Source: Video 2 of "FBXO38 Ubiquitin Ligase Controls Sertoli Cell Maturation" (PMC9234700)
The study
The authors made C57BL/6N mice with exon 4 of Fbxo38 deleted by CRISPR/Cas9, and compare knockout with wild-type animals in body growth, testis structure, sperm formation and Sertoli cell gene expression.

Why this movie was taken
It is part of the assessment of sperm from young males (6 weeks old), one movie per genotype; this one should be the knockout and its partner, Movie S1, the wild type. Sperm were released from the cauda epididymidis, incubated for 30 min at 37 °C in medium with 0.75 mM methyl-β-cyclodextrin, and viewed on a Zeiss Axio Vert.A1 microscope. No fluorescent marker or stain is described. There is a single panel, with black bands above and below the image. The file has 46 frames; frame interval, total duration and scale are not given.

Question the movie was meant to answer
What do sperm from the knockout male look like, and do they move, and if so how?

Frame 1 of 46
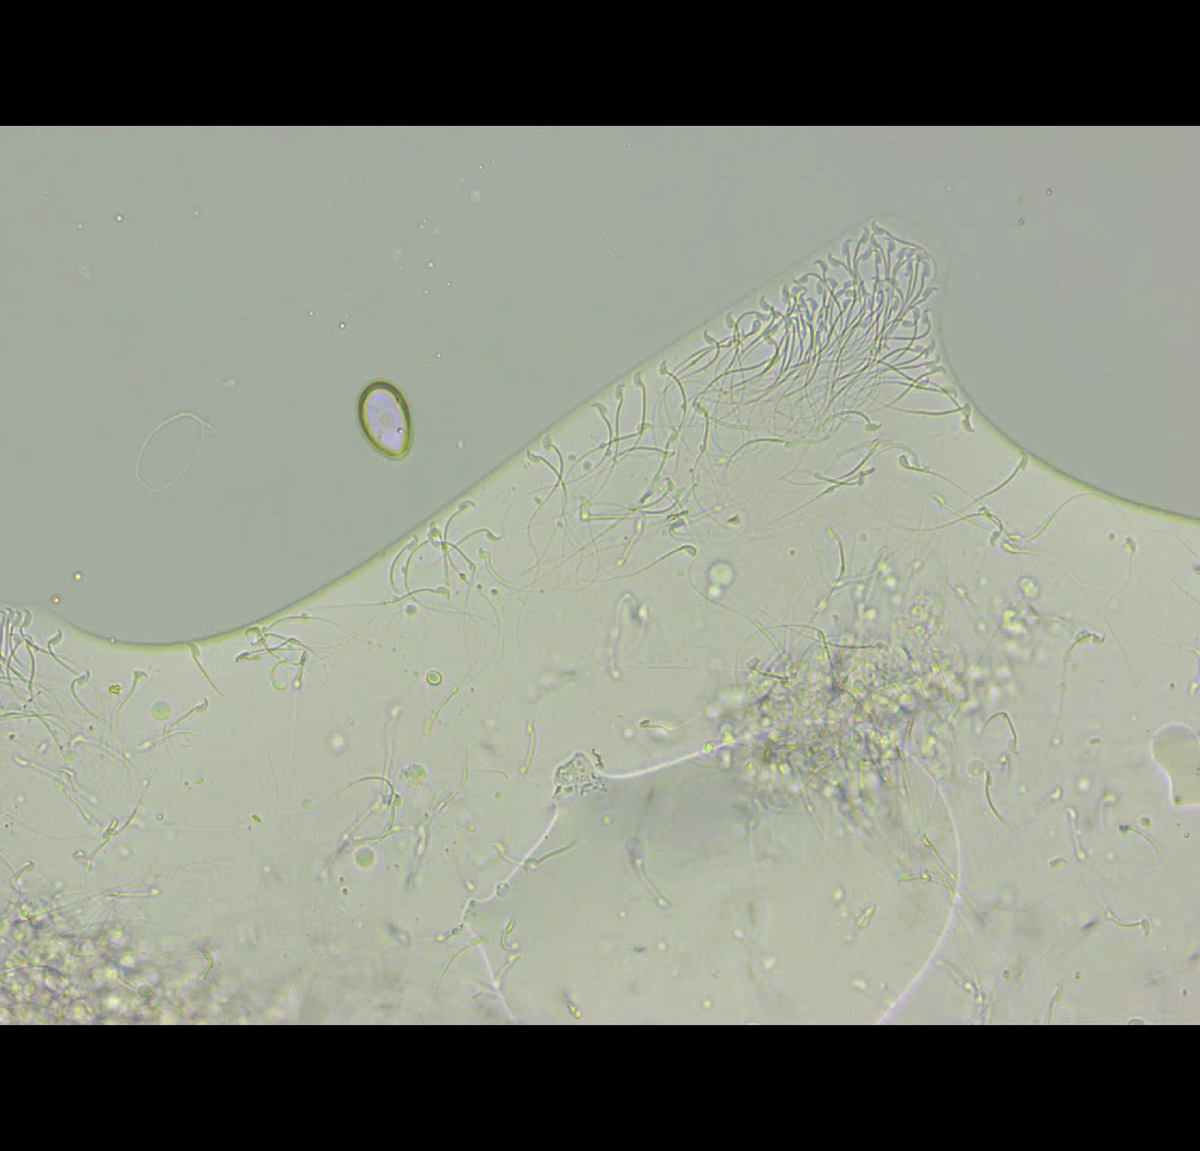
These are mouse sperm released from the cauda epididymidis, the store where sperm that have acquired the capacity to swim are held quiet until release. Each cell has a hooked head carrying the DNA and acrosome, a mitochondria-packed midpiece, and a long flagellum whose dynein motors slide microtubules to make it beat. Methyl-β-cyclodextrin strips membrane cholesterol, which in other work promotes capacitation and vigorous beating. The movie asks whether sperm from a young male, presumably the Fbxo38 knockout, are well built and motile.

Many cells have the hooked head and a long tail, so spermiogenesis has produced recognisable sperm. Others have sharply curved or hairpin-bent tails, including one beside the central clump; whether these are fixed defects or moments in a beat cannot be told yet. Sperm crowd the fluid's edge, heads outward and tails trailing inward in a dense tuft, as swimmers trapped at a boundary would, though a retreating meniscus could also gather them. The clumps mix sperm with many round bodies, probably shed immature germ cells, epididymal cells or cytoplasmic remnants; a 6-week-old male is in its first waves of spermatogenesis, so such material need not reflect the mutation. One still frame cannot show motility.

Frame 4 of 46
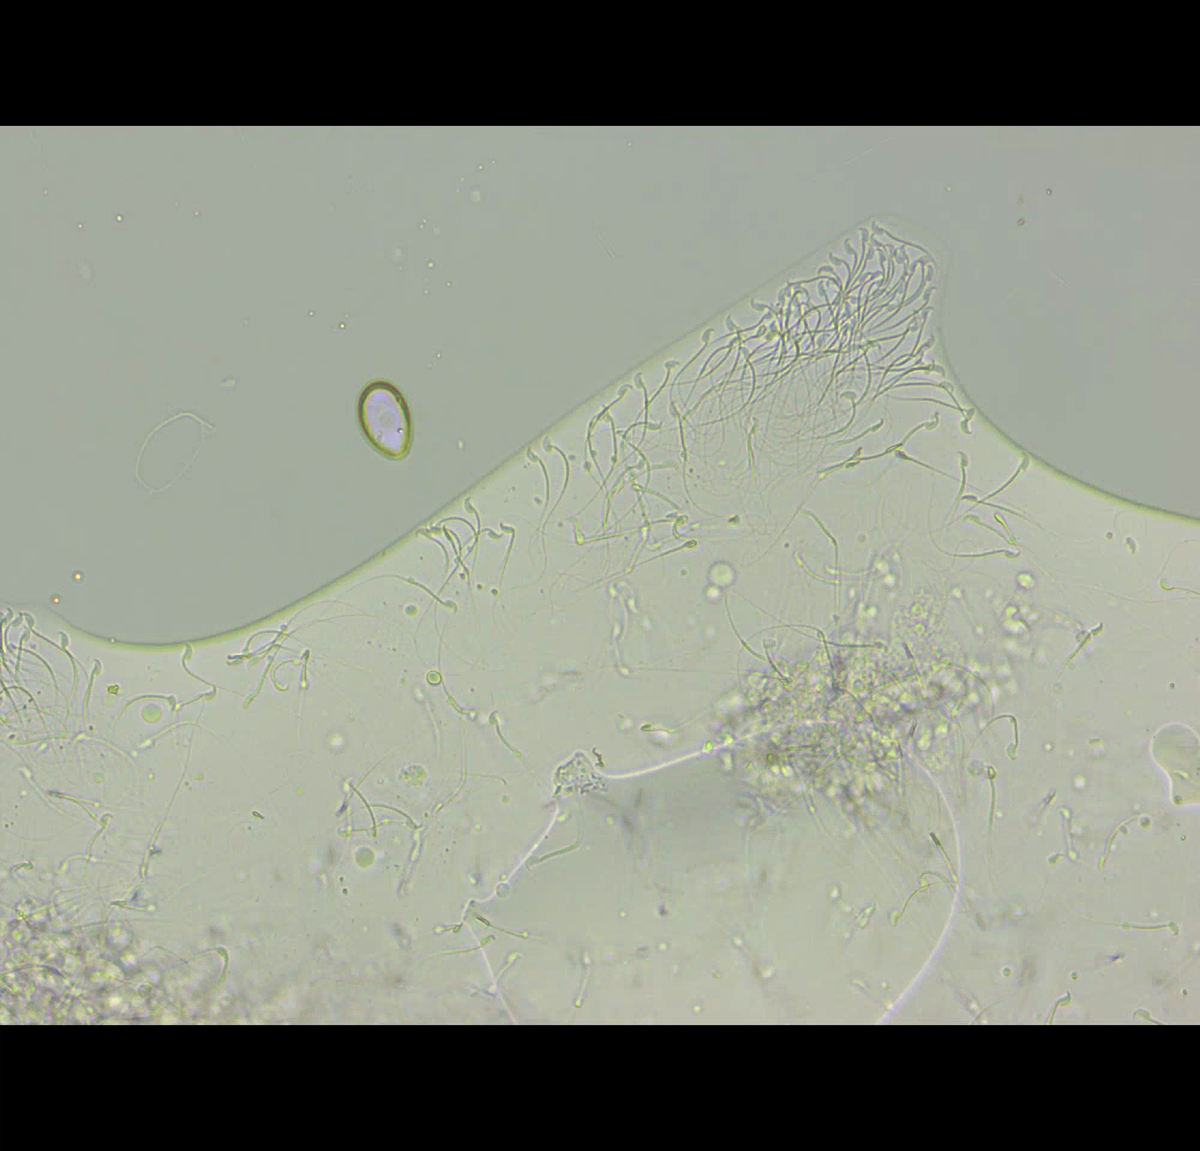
Many of these sperm are motile. Their flagella change curvature from frame to frame while the round cells and clumps stay put, so dynein-driven microtubule sliding, rather than fluid drift, is moving them. Along the fluid's edge the heads stay packed while the tails sweep behind them, which supports trapped swimmers pushing against a boundary, although a meniscus may have helped gather them. Some free cells make headway: one, away from the clump, bends its tail alternately as its head advances slightly, and another swims into view nearby. A sperm whose head touches a round body swings its flagellum without leaving, so it is probably tethered there.

The hairpin-bent sperm beside the central clump keeps its shape throughout, so its bend looks fixed rather than a beat phase. A maturation defect, osmotic swelling or handling damage could each cause this. Without the frame interval, beat frequency and hyperactivation cannot be judged, and neither can a mutant effect without the wild-type movie.

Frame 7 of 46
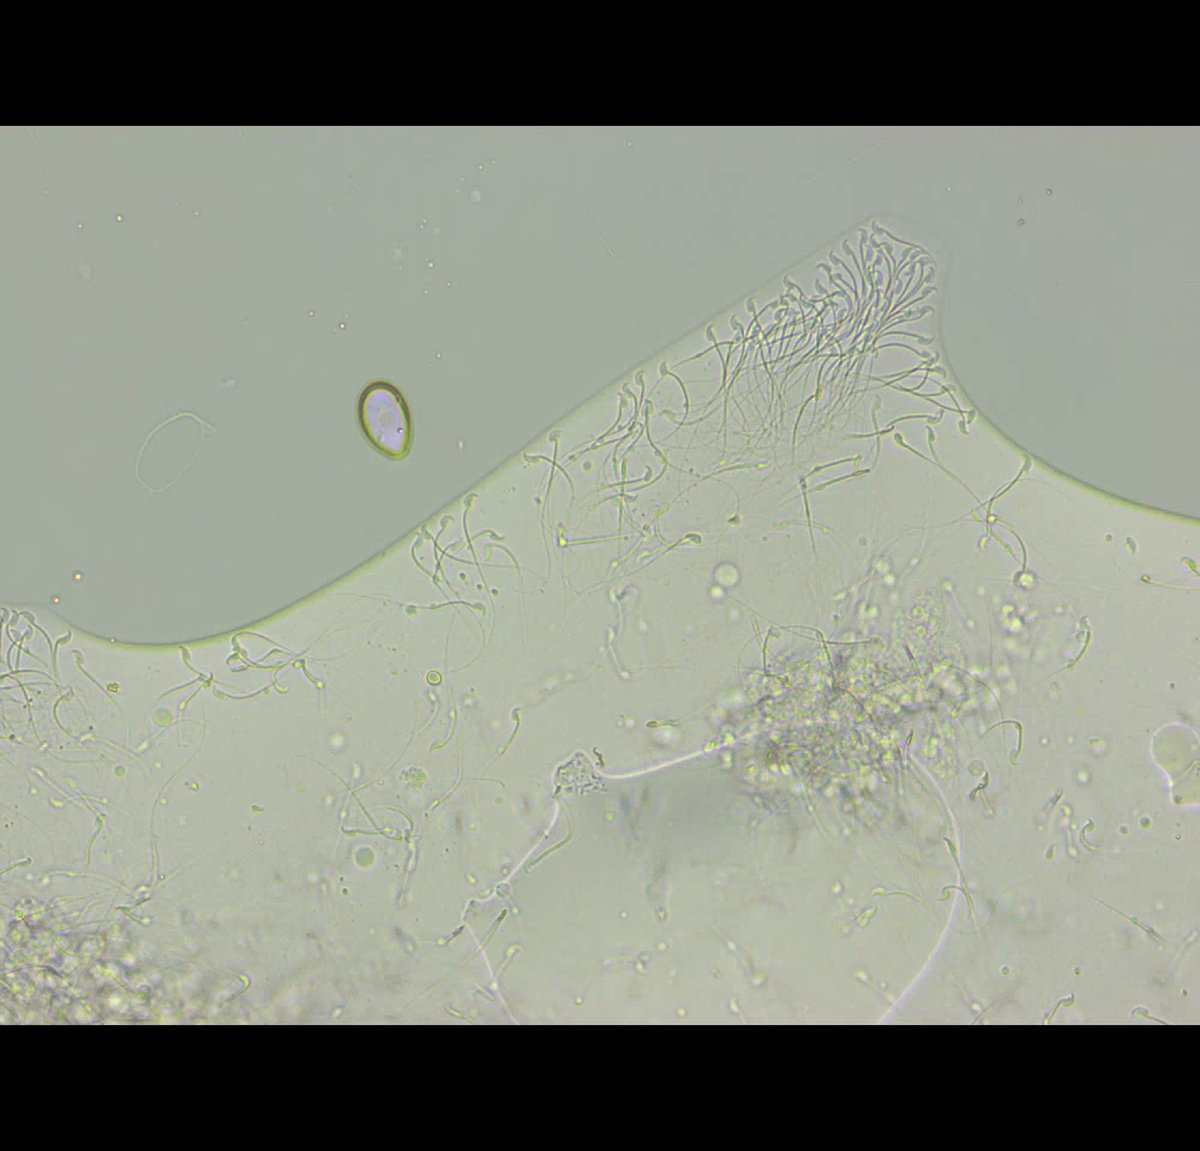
The motile sperm keep beating, but much of the bending still yields little travel. The sperm against the round body beside the central clump swings its flagellum from nearly straight to a broad arc while its head stays close to its contact. A second sperm then arrives there, its head seen edge-on below the first, so the tight S that follows is two overlapping cells. The broad arc shows the axoneme can bend strongly; it resembles hyperactivation, but contact and sparse sampling could exaggerate or disguise the beat pattern.

Away from the clump, one cell near the field's edge advances head first with its tail trailing, and another moves slightly toward the fluid boundary, straightening a kinked tail as it goes. That bend was therefore part of a beat, unlike the hairpin beside the clump. On the clump, a sperm with a sharp corner behind its midpiece lifts that midpiece from slanted to nearly upright while the corner stays, so it is bent but not still; a neighbour forming a broad arch over the clump does hold its shape. At the boundary, tails rearrange behind heads that barely move, fitting trapped swimmers. The sample thus mixes progressive, held and persistently bent cells.

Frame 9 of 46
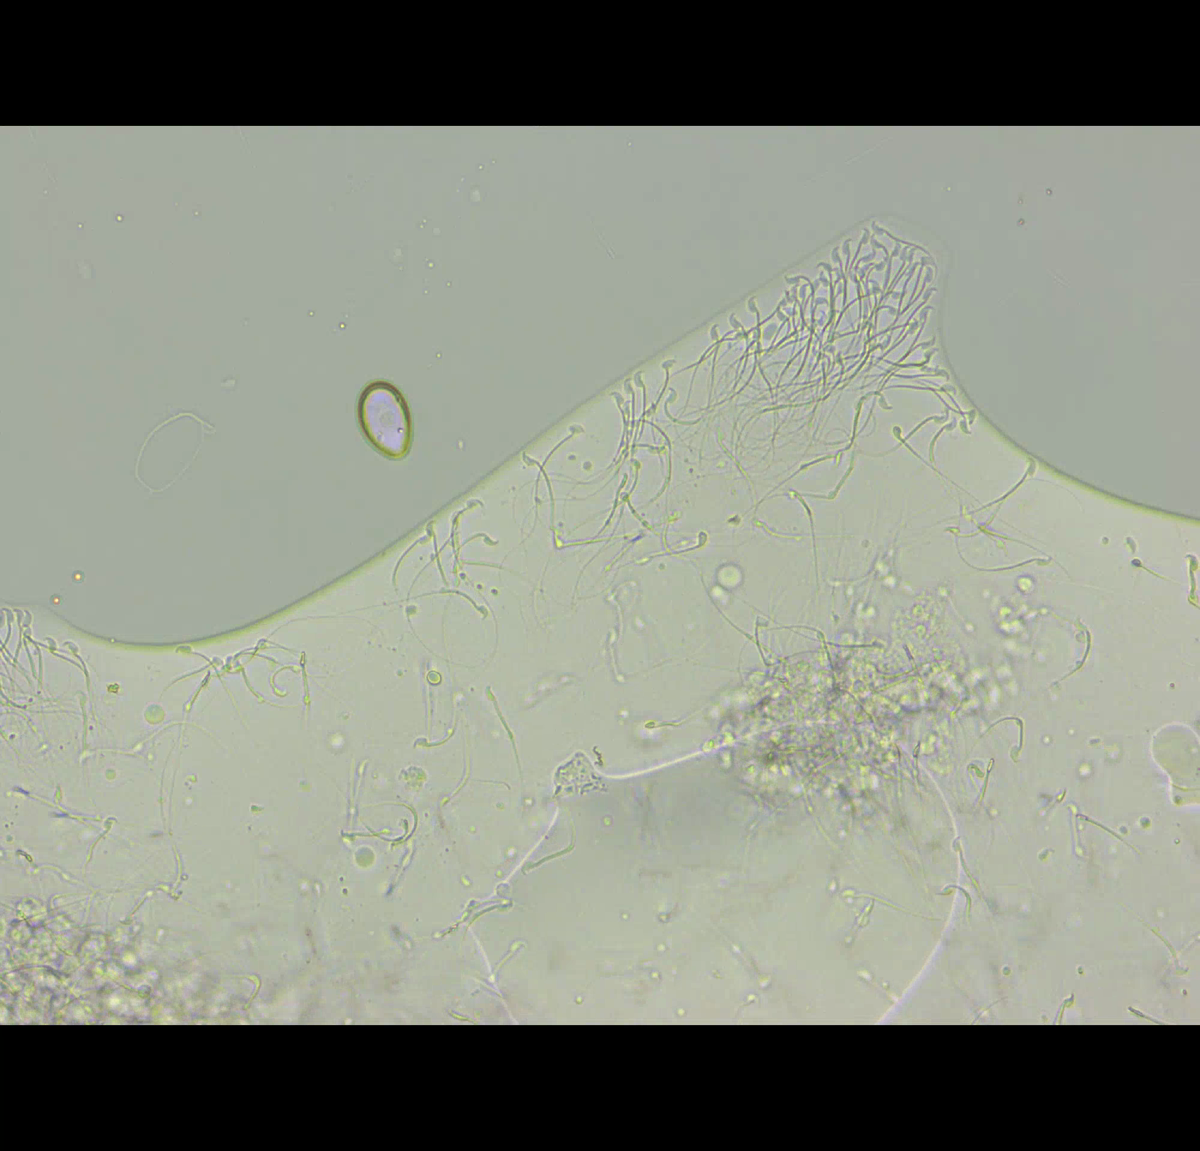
Some of these sperm roll about their long axis as they beat, a sign that their flagella bend in three dimensions. Just left of the clump, a cell that showed its hooked face now presents a thin, straight profile, with its head slightly advanced. Right of the clump, a strongly curved cell seems to straighten into a narrow-headed cell with a trailing tail; rolling, unbending or both could explain this. Nearby, another sperm travels head first away from the clump, then blurs, perhaps because it has left the focal plane.

Between the clump and the fluid edge, a sperm whose head overlapped a round body has swung clear while the body stays put. Contact alone therefore does not establish tethering, which I inferred too readily; sticking may be transient, or the cells may simply overlap. The hairpin-bent sperm keeps its shape, strengthening the case for a fixed bend. Heads remain packed at the boundary while their tails rearrange, so force is still being generated with little net travel.

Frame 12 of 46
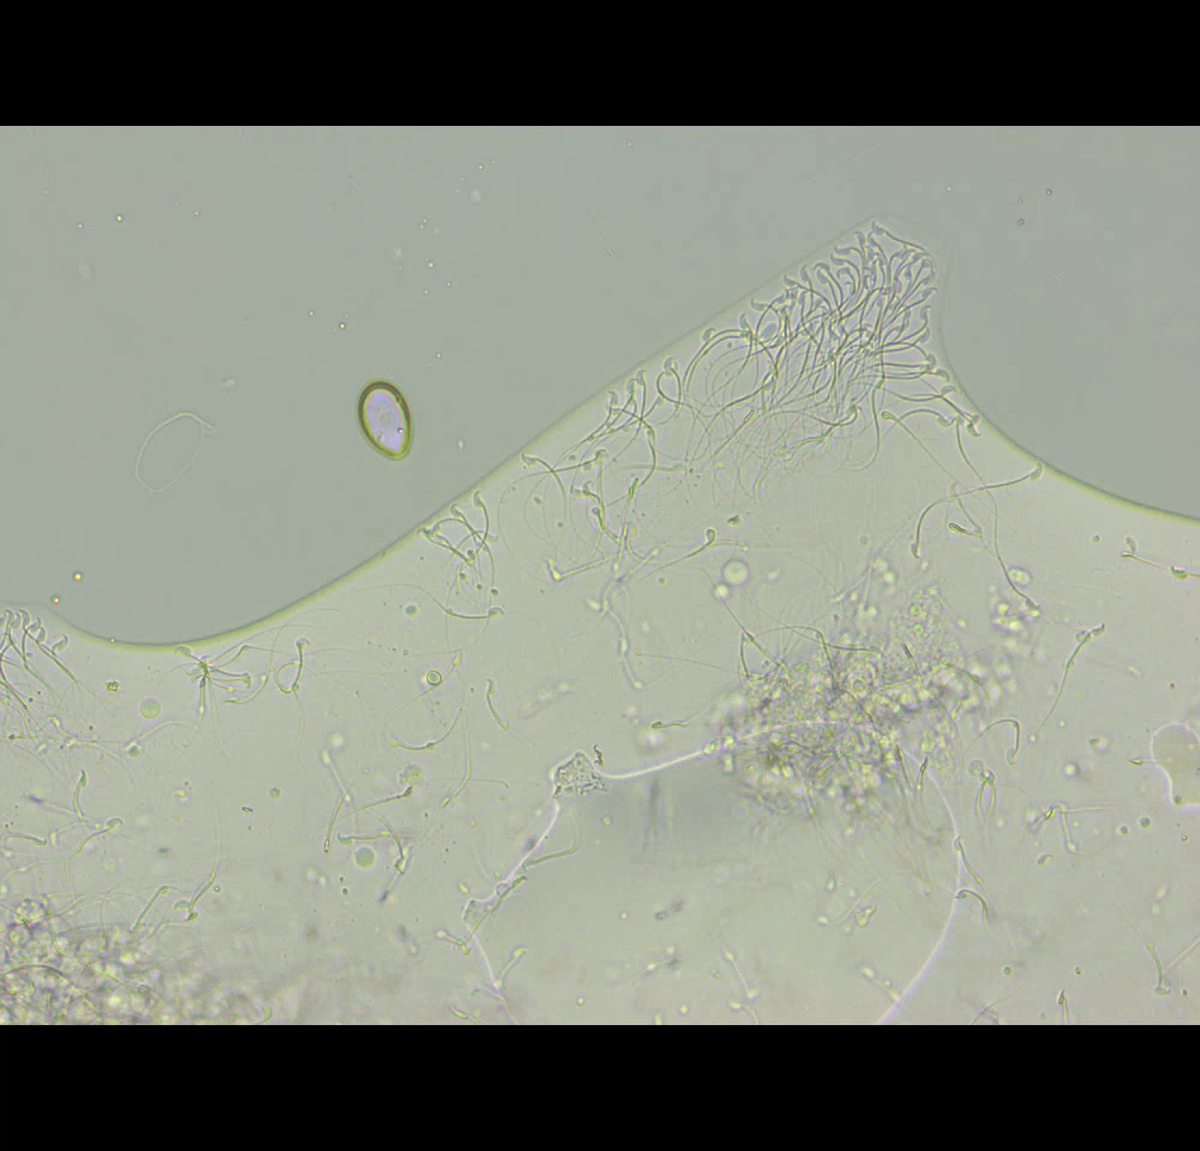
The flagella keep beating strongly, and this interval separates rolling from travel. The curved sperm right of the clump first straightens with a narrow head profile, then shows its hook again as its tail bends gently. It is therefore both unbending and rolling, although its head barely advances. Above the clump, the sperm that swung clear of a round body turns its head down past the bodies and moves about one midpiece length, so its asymmetric bends steer a cell that is also travelling.

The sharply angled sperm on the clump slides sideways along the margin with its corner kept, so it is neither inert nor firmly stuck. The hairpin-bent cell beside the clump still does not change. Below it, the loop at the round body is two sperm with heads side by side and tails bowing apart. To the lower right, the limb that swings belongs to a sperm crossing a still one. The still cell carries a swelling about one midpiece length behind its head, with its tail leaving at an angle there, as a retained cytoplasmic droplet might look. At the fluid edge, tails arc more deeply while heads stay put.

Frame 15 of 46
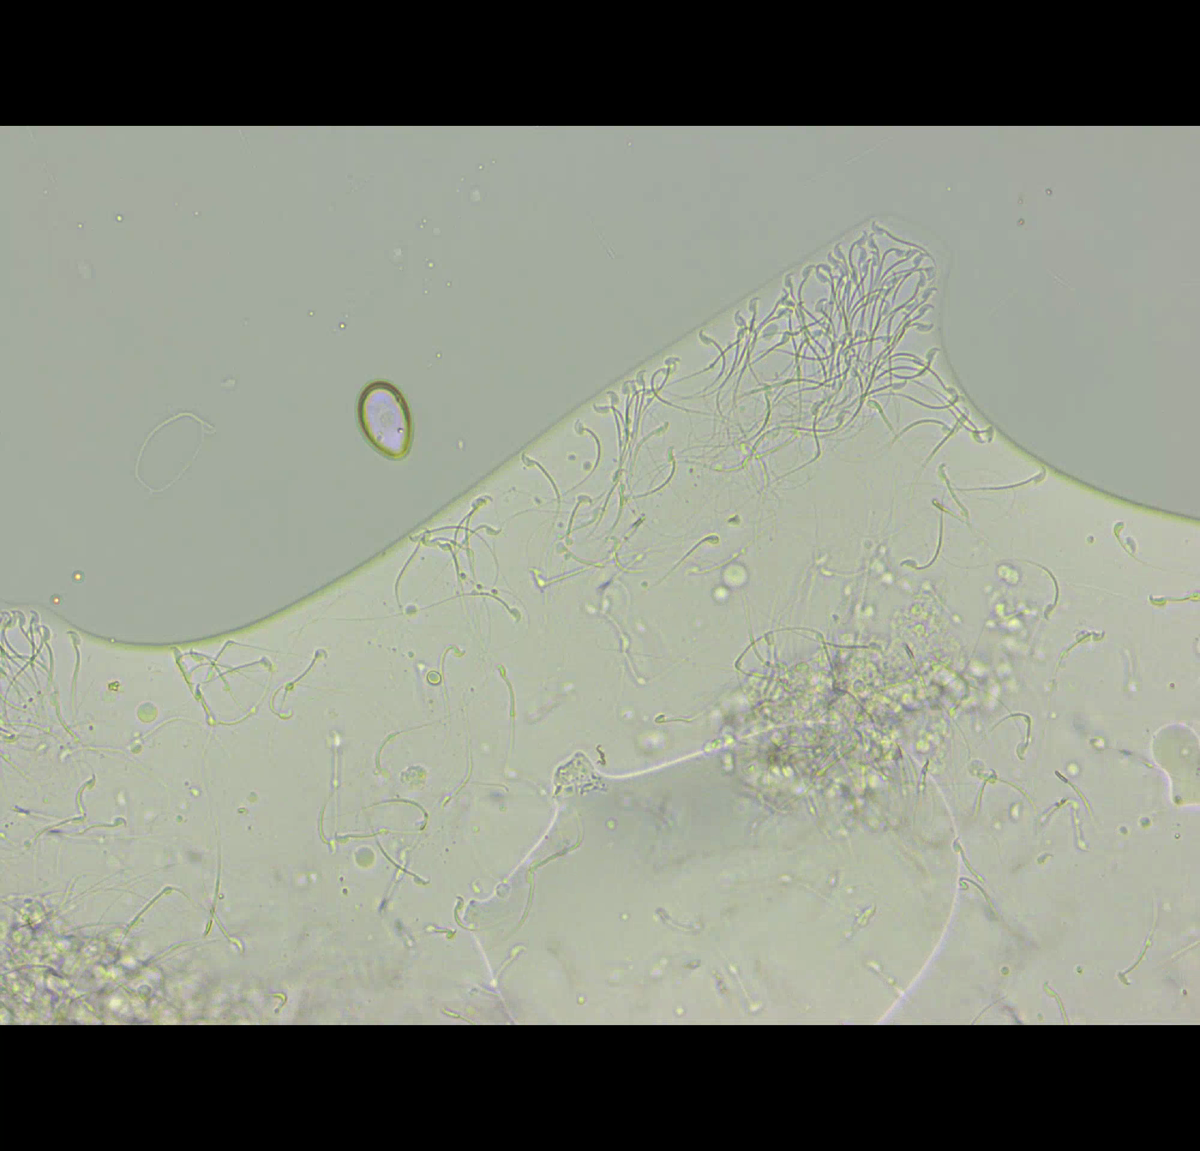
These sperm still show strong bending with modest travel. Right above the clump, one cell goes from a nearly straight tail to a deep, one-sided arc as its head dips past the round bodies, and a neighbour curls into a J that turns its head back. Asymmetric bends like these redirect a sperm. In other work they mark hyperactivation, but a few frames without timing cannot establish it here.

At the round body below the hairpin-bent cell, the two sperm swing their tails from a narrow lens to opposite sides, spanning a broad arch, while both heads stay at the contact. Two cells held at one body suggests adhesion to it or to each other, though I cannot identify what binds them; mouse sperm are known to attach reversibly to surfaces and to one another (PMC4354980). The hairpin cell shifts slightly but keeps its sharp bend, perhaps nudged or beating weakly, so immobility is not proven. The angled sperm on the clump folds a little tighter as its corner slides outward past the clump margin, so its flagellum is active beyond a bend that does not open. At the fluid edge, tails reorganise behind heads that remain trapped.

